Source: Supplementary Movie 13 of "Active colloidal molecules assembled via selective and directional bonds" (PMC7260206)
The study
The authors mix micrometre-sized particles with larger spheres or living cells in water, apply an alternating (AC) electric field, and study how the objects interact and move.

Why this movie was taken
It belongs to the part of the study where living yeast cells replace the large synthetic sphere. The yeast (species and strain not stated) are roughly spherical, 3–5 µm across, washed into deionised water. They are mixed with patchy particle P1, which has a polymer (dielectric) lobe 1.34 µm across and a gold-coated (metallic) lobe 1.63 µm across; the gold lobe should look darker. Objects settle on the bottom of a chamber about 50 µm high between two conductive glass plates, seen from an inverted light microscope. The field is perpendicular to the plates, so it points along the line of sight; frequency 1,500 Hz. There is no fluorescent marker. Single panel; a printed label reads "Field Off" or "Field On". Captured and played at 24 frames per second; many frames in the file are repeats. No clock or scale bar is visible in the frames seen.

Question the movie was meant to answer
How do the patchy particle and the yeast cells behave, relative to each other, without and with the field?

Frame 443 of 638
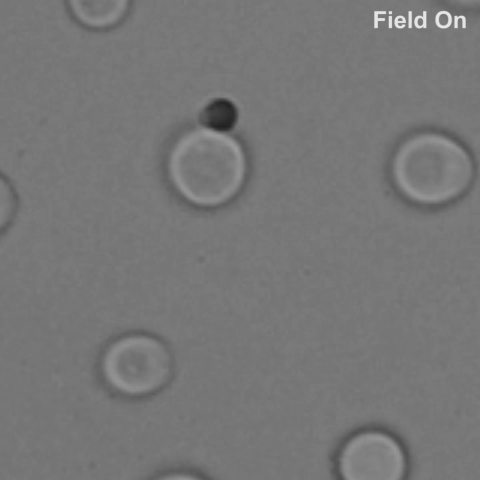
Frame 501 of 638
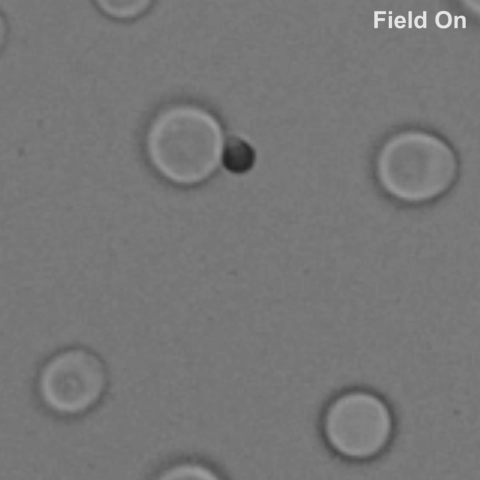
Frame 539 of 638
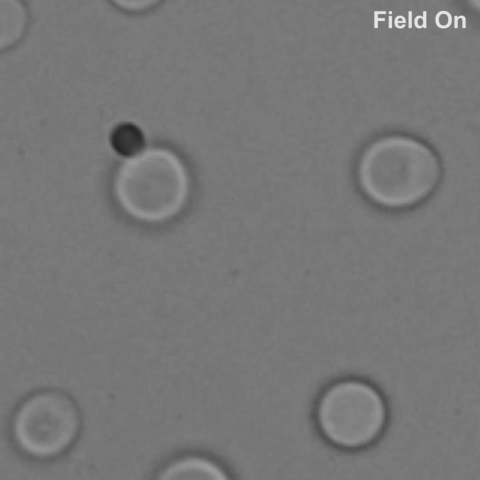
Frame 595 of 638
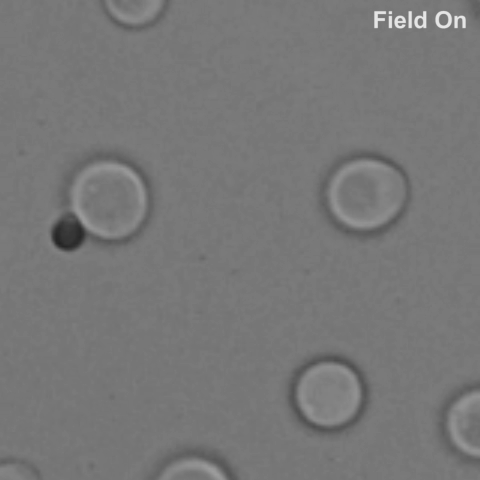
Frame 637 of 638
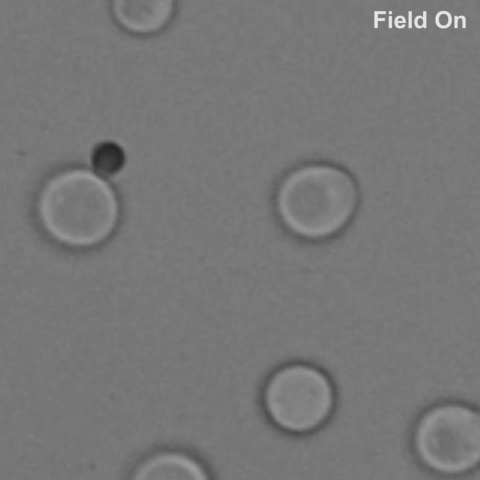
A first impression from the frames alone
Bistable contact motor: the orbit reverses when the polymer lobe flips to the mirror-image lean. Seen: after about five and a half turns in one sense, the particle slows and the pale polymer lobe swings to point straight into the wall. The lobe then leans the other way and the particle orbits in reverse at a similar pace. Field and partner cell are unchanged. The lobe-in posture also appears at the early stall (frames 277-282), which restarted in the original sense, and at the end, where the outcome is cut off. Inference: the two leans are mirror-image stable states with a straight-in barrier state between them, so orbital sense is set by spontaneous symmetry breaking and not by built-in chirality of cell or particle. The trigger of the flip is unexplained.

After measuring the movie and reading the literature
Orbiting particle flips its lean and reverses
In one movie, a self-propelled two-lobed particle circling a yeast cell reversed its orbit once, when its pale lobe swung to roughly the mirror-image lean, and it then circled back at about the same speed with the field still labelled on.

A two-lobed particle, half gold and half polymer, swims polymer lobe first in an AC field and sticks to a yeast cell. Does the lean of the pale lobe set its circling sense, and can that switch? The evidence is one reversal in one pair. Dwell times, a second reversal, repeated field cycles and a field record are all missing and cannot be obtained from the supplied movies.

The reversal is real. Every decoded live frame is distinct and was tracked. The particle made 5.5 counter-clockwise turns, stopped near frames 537-539, and made 1.2 clockwise turns, at +113 +/- 21 and -114 +/- 17 degrees per second. The lobe pointed -48 +/- 16 degrees from the wall normal before and +46 +/- 16 after, leading both times, as the images show. Cell texture turned little, so the particle seems to slide round the cell, though shading was not controlled for.

Several measurements limit the claim. Two-group statistics largely restate the two epochs. Within an epoch, lean predicts speed weakly. Some small-lean frames kept full speed, and one slow-down came without straightening. The early stall was not straight in, and a neighbour was near. In the final frames one lean index reaches zero while the other stays leaning, and the ending is cut off. The indices also differ by about four frames at the flip, so the order of lean and reversal is unresolved.

The explanation I favour uses the authors' model: gold-lobe attraction tilts the particle, and propulsion then pushes it sideways. Our lean implies a bond angle of 42-44 degrees, near their plotted 48. Left and right tilts should be equivalent, so a flip should reverse the orbit. That is inference; the barrier and spontaneous trigger are untested. In Movie 6, neither of two usable synthetic pairs reversed. They circled in opposite senses, but with different particles, and the lobe reading in one was noisy. A wall feature or unlabelled field change is not excluded. No neighbour was near at the flip.

The paper describes tilt, steering and sliding. I found no reversal in the passages, Figures 3 and 6, or supplementary text I read; supplementary figure pages were not viewed. Noise-driven reversal between two mirror orbital states, with measured rates, is known for a feedback-steered microswimmer (PMC9813373). What remains new is a single contact-tilt example on a living cell, where the cell serves as a passive post.

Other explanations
1) A local feature of the cell wall turns the particle: about 20%. For: the supplement says cell surfaces are irregular. Against: the particle passed the reversal's lab angle (119 deg) on five earlier turns without reversing, the cell appears to turn little, and speed depends little on lab angle (R2 0.06). Slow cell rotation keeps it open.
2) Unlabelled change of voltage or frequency: about 10%. Against: speed and lean magnitude match on both sides. No field trace exists, so it is not excluded.
3) Neighbour or bulk flow: about 5%. Against: at frame 537 the nearest other segmented object is 230 px away (about 12 um by the gold-lobe scale, inferred). At frame 277 a neighbour is 53 px away, so the early stall may be neighbour-related. Flow was not measured.
4) Built-in chirality of particle or cell: about 3%. Against: the same pair ran both ways at matched speed. Only one pair counted.
5) Splice, mirrored frames or optical artefact: about 1%. Against: continuous frame differences and continuous scene.

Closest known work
Nearest opened: PMC9813373 (passages). One microswimmer circling a target has two rotation states and spontaneously reverses; reversals are noise-driven crossings between minima +/-theta, with rates fitted by Kramers theory. Same: mirror orbital states and reversal of one swimmer. Differs: the states come from programmed delayed feedback, not contact tilt. Left as new here: one reversal coupled to a visible flip of contact tilt on a living cell, without the rates that paper has.
PMC10191443 (opened, passages): Quincke dumbbells circle CW or CCW, 'not predefined'. Differs: no partner object; no lean flip in the passages read.
PMC7260206 (source; opened): tilt, steering and sliding; no reversal in what I read.
Abstract only: PMC7468299 (rollers with spontaneous handedness); PMC13626079 (magnetic dimers hopping between two angles); PMC4686856 (boundaries steer Janus swimmers).

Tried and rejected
Splice or repeated frames: rejected. Rigid co-rotation of cell and particle: unlikely, no shading control. Neighbour collision: rejected at frame 537, kept for the 277 stall. Strong lab-angle dependence of speed: not found. Early stall as a straight-in state: rejected. Graded lean-speed law within a state: weak. Lean flip preceding the reversal: order unresolved, as the two indices differ by about four frames. First Movie 6 tracker failed on P1; the replacement lost part of that clip and its brief positive speed there is tracking loss, judged by eye. Clips 3-4 of Movie 6 could not be tracked usefully.

